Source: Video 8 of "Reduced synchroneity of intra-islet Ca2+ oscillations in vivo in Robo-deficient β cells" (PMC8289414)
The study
The authors delete the receptors Robo1 and Robo2 only in the β cells of mice (Robo βKO), which changes how the endocrine cell types are arranged in the islet. They image islets inside the pancreas of living, anaesthetised mice and test how islet architecture relates to β cell calcium activity.

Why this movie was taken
It is the control half of a blood supply test, to be compared with a Robo βKO islet. Control mice are Robo+/+ and carry a β cell Cre driver. The tip of the pancreas is externalised and an islet at its surface is filmed with a multiphoton microscope (20x objective, laser at 820 nm). The fluorescent glucose analog 2-NBDG (gray) is injected through a tail vein catheter during recording (50 µL of 5 mg/mL). There is one panel, a single optical plane, 512 x 512 pixels, at 1 Hz. The printed clock runs from 0 to 15 sec; the moment of injection is not marked. No scale bar is stated.

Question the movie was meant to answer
When and where does the injected glucose analog appear in the islet, near blood vessels and farther from them?

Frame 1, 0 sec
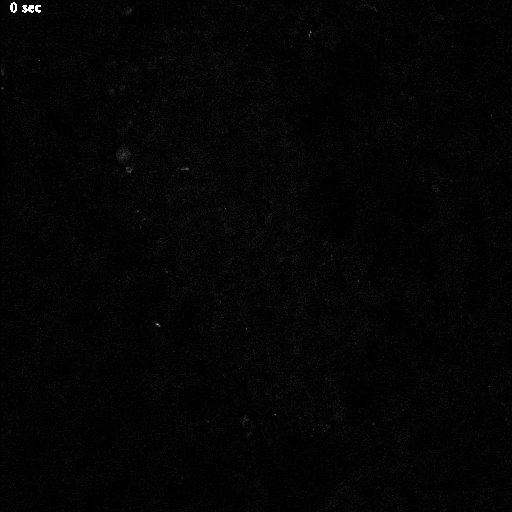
A mouse pancreatic islet is being filmed in place with its circulation intact. It is a cluster of mostly β cells, with α, δ and other endocrine cells largely at its edge in normal mice, surrounded by exocrine tissue. From other work, islets carry a dense net of fenestrated capillaries, so glucose passes quickly from plasma into the narrow spaces around the cells. Mouse β cells take it up mainly through GLUT2 and phosphorylate it with glucokinase, and the resulting metabolism drives calcium entry and insulin release. The small tracer 2-NBDG can follow the first steps of this route, so it tests how fast and how evenly blood supplies β cells near vessels and farther from them. In its first seconds, signal would report plasma and interstitial delivery more than uptake.

At 0 sec the islet shows no sign of tracer: no vessel is outlined, and tissue is visible only after strong brightening. The faint, broad glow through the middle is probably autofluorescence from the islet's cells, with NAD(P)H and flavins as likely sources. Darker patches beside it could be unfilled vessels or weakly fluorescent tissue. The few bright spots, present before any visible filling, are probably autofluorescent cells or deposits. This is the baseline for judging arrival.

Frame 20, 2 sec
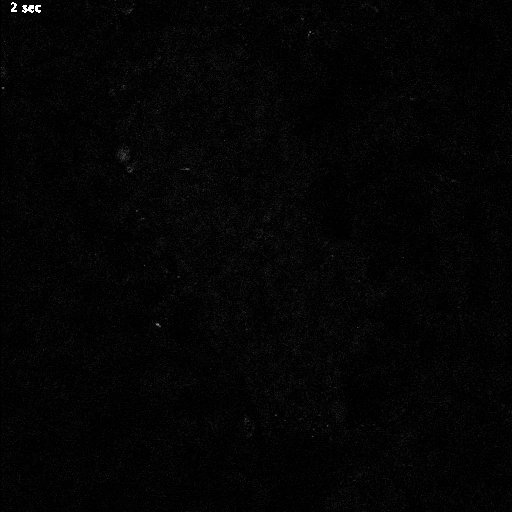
The islet has not yet received detectable 2-NBDG. Through 2 sec no capillary or feeding vessel fills, the islet's own glow stays at its baseline level, and the darker patches beside it remain dark. The small differences across the islet are no larger than the second-to-second noise of so faint a signal. The same bright spots persist in nearly the same places, which supports reading them as fixed autofluorescent cells or deposits rather than tracer carried in blood.

A silent interval is expected if the injection has already begun: dye from a tail vein must return to the right heart, cross the lungs and leave through the aorta before it reaches the pancreatic arteries, which in mice usually takes a few seconds. Because the injection is unmarked, this wait cannot be read as a circulation time, nor as slow perfusion of the islet.

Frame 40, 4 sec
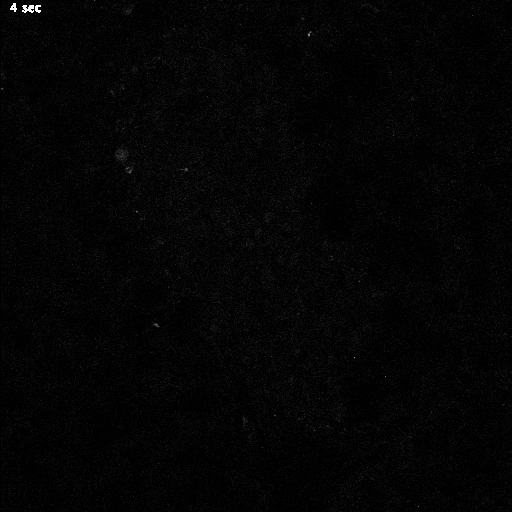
The islet still has no detectable 2-NBDG at 4 sec. Its broad glow stays at baseline, no capillary or feeding arteriole stands out, and the darker patches alongside remain dark, so none of them can yet be identified as a vessel. The faint spots within and along the edge of the islet sharpen, smear or fade from one second to the next, while the tissue shifts slightly. This fits small breathing or pulse movements carrying fixed autofluorescent structures through the thin optical plane, rather than tracer arriving.

Glucose handling by the β cells therefore cannot be judged yet, since no tracer has been seen to reach them. The flat baseline does help the later reading: movement alone produces only small local flickers, so true delivery should appear as a sustained rise, probably first in vessels and then in the tissue around them.

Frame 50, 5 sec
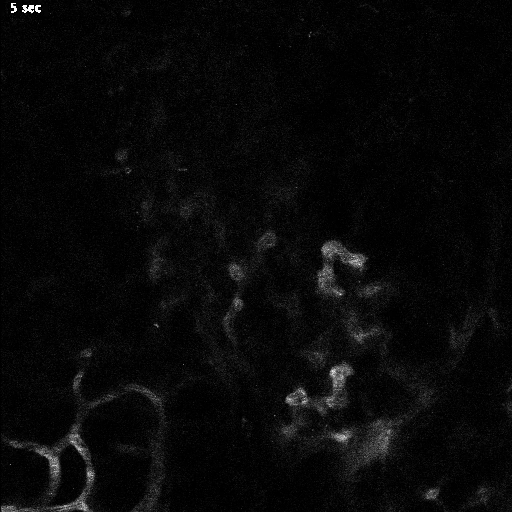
The bolus of 2-NBDG reaches the pancreas between 4 and 5 sec and fills capillaries inside the islet. Short, winding, branched segments now stand out among the endocrine cells, as expected for islet capillaries crossing a thin optical plane. Straighter, looping vessels in the neighbouring tissue fill within the same second, so no islet-first order can be resolved. A broad, blurred band along the islet's edge may be a larger vessel partly out of focus.

The tracer is still mostly in plasma: vessel edges are fairly sharp and the tissue between them stays dark. Fine mottling within some segments could be red cells excluding dye. There is no evidence yet of β cell uptake.

One end of the islet is filled more strongly than the other. Blood may enter there first, but if the frame is scanned line by line as dye arrives, later lines would also look fuller.

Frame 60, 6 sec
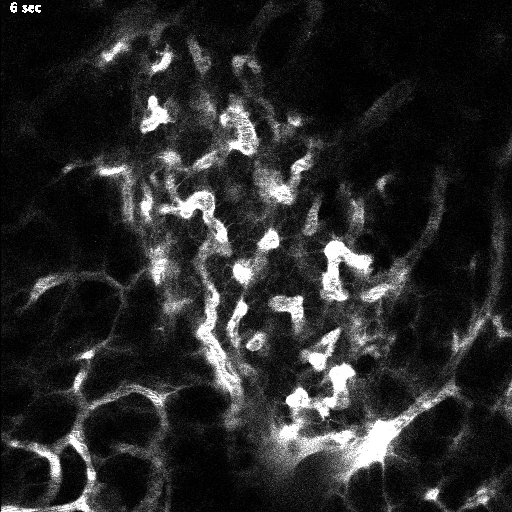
2-NBDG now fills capillaries throughout this plane of the islet, one second after arrival. Many more wide, winding segments have appeared, and those already filled are much brighter. The end that lagged has caught up, so its delay was about a second at most; progressive flow and line-by-line scanning both still fit. Dark streaks along the longer vessels support red cells moving through labelled plasma.

Tracer is probably already leaving the blood. Faint threads run between islet cells, as expected if this small molecule crosses the endothelium; islet capillaries carry about ten times more fenestrae than exocrine ones (PMC7695455). Tissue 9-14 µm from any visible capillary has gained about 85% as much signal as tissue 4-6 µm away, so any delay in the middle of the gaps is probably under a second, although haze from vessels above or below may contribute. Cell-sized areas remain far darker than vessels, so uptake is not evident.

The area at the islet's edge was dimmer than nearby capillaries at 5 sec and is now intensely bright. It is a wedge that tapers between acini and encloses faint dark ovals, which suggests connective tissue receiving leaked tracer, but a blurred vessel remains possible.

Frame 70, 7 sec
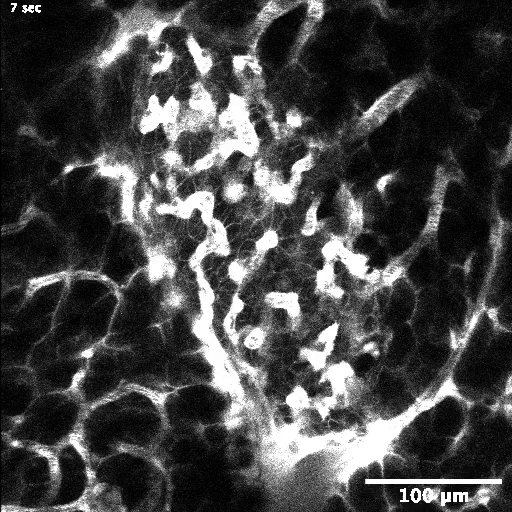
2-NBDG is now spread through the narrow spaces around islet cells, about two seconds after it reached the islet. The few threads seen at 6 sec have become a fine mesh outlining dark bodies roughly 10-15 µm across, the size of endocrine cells. The mesh reaches the middle of gaps between visible capillaries, where signal is nearly as high as beside them, so cells farther from vessels are supplied almost as soon. Diffusion of so small a molecule over one or two cell widths should take about a second or less, although unseen capillaries above or below may shorten the path.

Cell interiors have also risen to about six times baseline. Two very dark bodies at the islet's border gain far less, so out-of-focus light alone explains this poorly; tracer may be starting to enter cells. Islet capillaries are near saturation, which hides most red cell shadows. Exocrine capillaries also brighten, and thin seams now outline more acini.

A long islet capillary runs to the bright edge area, so a venule may lie there. However, signal there is spreading as a wedge between acini around fixed dark ovals, and a similar area brightens at the islet's other end, so leaked tracer in connective tissue is more likely.

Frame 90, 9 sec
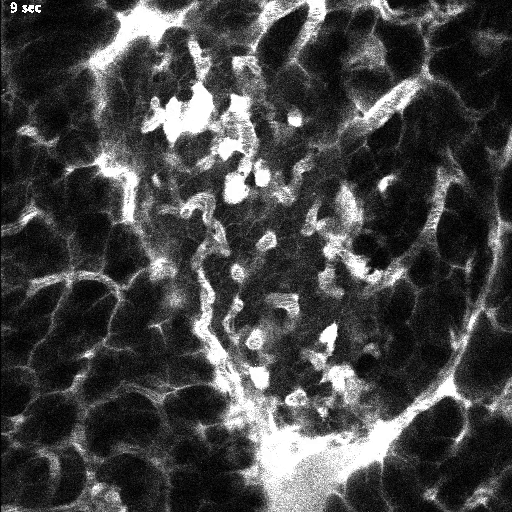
The peak of the bolus has passed through most islet capillaries by 9 sec, and 2-NBDG is washing out. From 8 sec, many segments dim enough for dark red cell streaks to reappear, so blood still flows as plasma tracer falls. The mesh between cells fades too, probably because falling plasma levels let tracer diffuse back into blood. Cell interiors change less: they peak near 8 sec and still hold at about five times baseline. Haze from vessels should fall with them, so some tracer has probably entered cells, though tracer between cells above or below could add to it.

Transit is uneven. A cluster about 35 µm across near one end of the islet and rounded bodies nearer its middle and edge, 13-18 µm wide, were mostly dim when neighbouring capillaries first filled, then brightened to saturation by 8 to 9 sec. They could be slow plasma, leaked pockets or damaged cells.

The edge area's bright part dims only a little while its duller part roughly doubles from 7 to 9 sec. Filling as islet capillaries clear suits tracer spreading through connective tissue better than a venule carrying islet outflow. Many exocrine capillaries and seams are still brightening, while others dim. This lag fits slower parallel supply or blood passing from islet to acini.

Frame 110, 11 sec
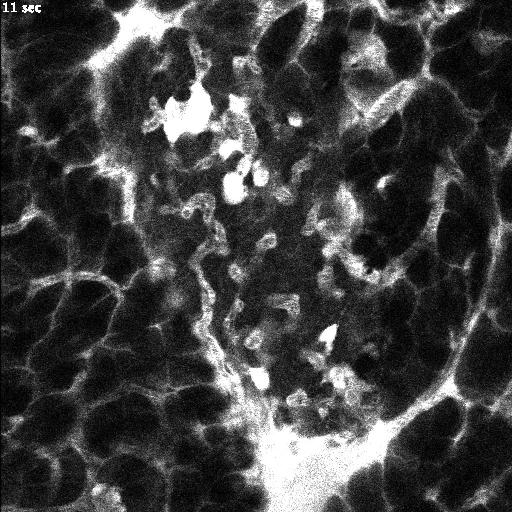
The islet keeps clearing 2-NBDG as plasma with less tracer follows the bolus, but more slowly than its capillaries filled. From 9 to 11 sec most islet segments dim gradually, and many show brighter rims around a darker, streaked core, as expected if red cells travel centrally with a plasma layer along the wall. The last threads between islet cells become hard to see, in the middle of the gaps as well as near vessels. Spaces between cells have fallen close to the level of cell interiors, which hold at about five times baseline. This fits tracer retained in cells, perhaps through GLUT2, whose high capacity lets glucose equilibrate across the rodent β cell membrane (PMC7462922), but no marker here identifies β cells.

The cluster near one end and the large rounded body remain saturated beside clearing segments, so slow or stalled plasma, trapped tracer or damaged cells all remain possible.

The duller part of the edge area keeps filling as islet capillaries dim, which favours tracer spreading through connective tissue over a venule. In the exocrine tissue, a body beside a straight vessel brightens steadily while that vessel dims, so it too is still gaining tracer. Seams between acini persist, so exocrine clearance lags.

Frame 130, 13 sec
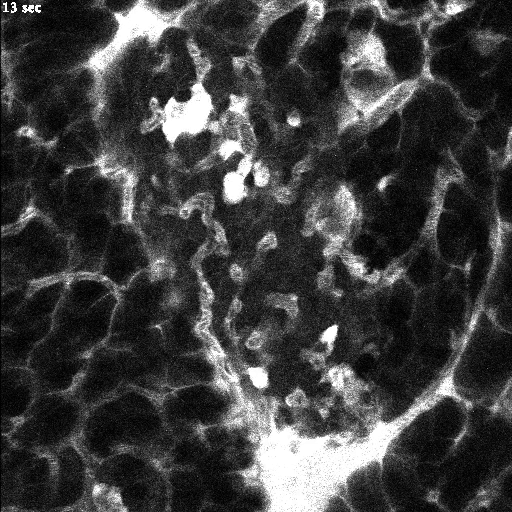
The islet's 2-NBDG washout is flattening into a slow tail. From 11 to 13 sec, islet capillaries dim only slightly and still carry visible tracer, far less change than when the bolus arrived or first cleared. Tracer returning for later passes probably slows the fall; recirculation peaks follow the first pass of dye in the mouse head (PMC3485229). Brighter rims and shifting dark streaks in the winding segments fit continued red cell flow, so islet cells are probably still exposed to low, falling tracer.

The smaller of the two rounded bodies and an isolated small spot lose some of their saturation, which fits slow exchange more than permanent trapping, although a small focus shift could contribute. The larger body and the nearby cluster stay saturated, hiding any modest loss.

The last duller part of the edge area now approaches saturation, about eight seconds after tracer reached the islet, and the exocrine body beside the straight vessel keeps brightening. Both are far slower than capillary transit and suggest spaces or cells that gain tracer gradually.

Islet cell interiors neither rise nor fall, staying at about five times baseline. That plateau fits retained tracer but cannot show phosphorylation. In islets grafted into the mouse eye, 2-NBDG is also reported to pass rapidly from capillaries into islet cells (PMC7695455).

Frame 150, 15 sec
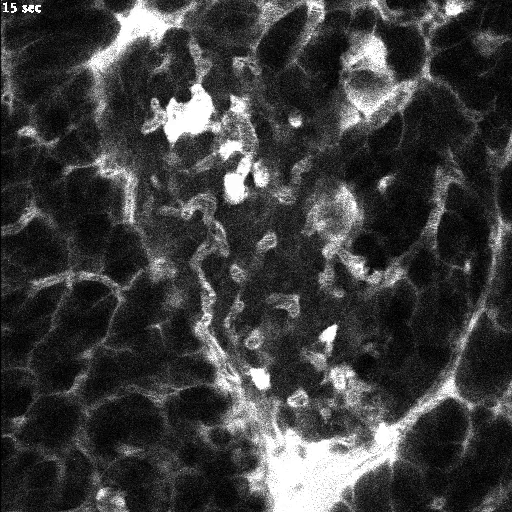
The islet is in the slow tail of 2-NBDG washout, with winding capillaries changing little from 13 to 15 sec. Their brighter rims and shifting streaks still fit flowing red cells in weakly labelled plasma. The gaps between capillaries show no renewed mesh. Cell interiors stay at about five times baseline, although vessel brightness has fallen by at least half since 7 sec, and the very dark bodies at the islet's border remain near their much lower level. Some tracer has therefore probably entered cells, but acinar interiors hold a smaller gain too, so this is not shown to be specific to β cells. The larger rounded body and nearby cluster stay saturated, seams between acini persist, and the slowly filling exocrine body gains a little more.

The cell-sized dark ovals near the islet-facing border of the bright edge area sharpen, with fine streaks along its outer margin, probably after a small focus shift. Several have held their places since the area first brightened, unlike flowing red cells, so they are probably cells excluding tracer in connective tissue.

Within this plane, tracer reached vessels at 5 sec and began to appear in mid-gap spaces at 6 sec, forming a full mesh by 7 sec, then largely cleared from both: broad, rapid delivery, with a low retained signal in cells.

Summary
Islet β cells receive glucose through dense, fenestrated capillaries: blood carries it in, and it crosses into the narrow spaces around cells before transporters take it up. From 0 to 4 sec the islet showed only faint autofluorescence. 2-NBDG reached islet capillaries and some exocrine ones within the same second, at 5 sec, and filled capillaries throughout the islet plane by 6 sec. Threads between cells at 6 sec became a fine mesh reaching the middle of gaps by 7 sec, so tracer had probably left the blood. From 8 to 11 sec most islet capillaries dimmed and showed flowing red cells as dark streaks, while the mesh faded, probably as tracer diffused back into blood. From 13 to 15 sec the fall flattened into a tail, probably sustained by recirculation. A few bodies stayed saturated, and connective tissue and some exocrine areas kept filling after the islet's peak. Cell interiors rose to about six times baseline by 7 to 8 sec and then held at about five times, while vessels fell by at least half. Some tracer therefore probably entered cells, but specific β cell uptake is not demonstrated.

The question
The movie answers this largely for delivery. In vessels, tracer is absent at 4 sec, appears at 5 sec and spans the islet plane by 6 sec. Farther away, tissue 9-14 µm from visible capillaries has already gained about 85% as much signal at 6 sec as tissue 4-6 µm away, and the mesh spans the gaps at 7 sec. Near and far cells therefore probably differ by less than a second. One frame per second cannot resolve that step, and capillaries above or below may supply the gaps. Time from injection cannot be judged. This is one control islet in one plane; the paper's single Robo βKO recording also first shows tracer at 5 sec and clears with a similar course, but two islets cannot settle a comparison.

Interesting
1. Cell interiors keep a low, steady signal after the mesh and plasma have faded, while two very dark bodies at the islet's border stay about three times dimmer. GLUT2 entry could explain this, but acini hold a smaller gain and tracer between cells above or below may contribute. A β cell label, with an impermeant dye in a second channel, would test it.

2. A cluster and rounded bodies in the islet saturate by 8 to 9 sec, after their neighbours, and stay saturated or nearly so to 15 sec as those capillaries clear; similar bodies occur in the Robo βKO recording. They could be slow plasma, trapped tracer or leaky damaged cells. Co-injecting a large dextran and a dead-cell dye, with z-stacks, would separate these.

3. The wedge at the islet's edge fills over about eight seconds around fixed dark ovals, and an exocrine body keeps brightening after the vessel beside it dims. Seams between acini also clear late. Leaked tracer spreading through connective tissue is my best reading of the wedge, though a vessel may lie within it; the exocrine body is uncertain. An endothelial label with a dextran, followed for minutes, would test both.

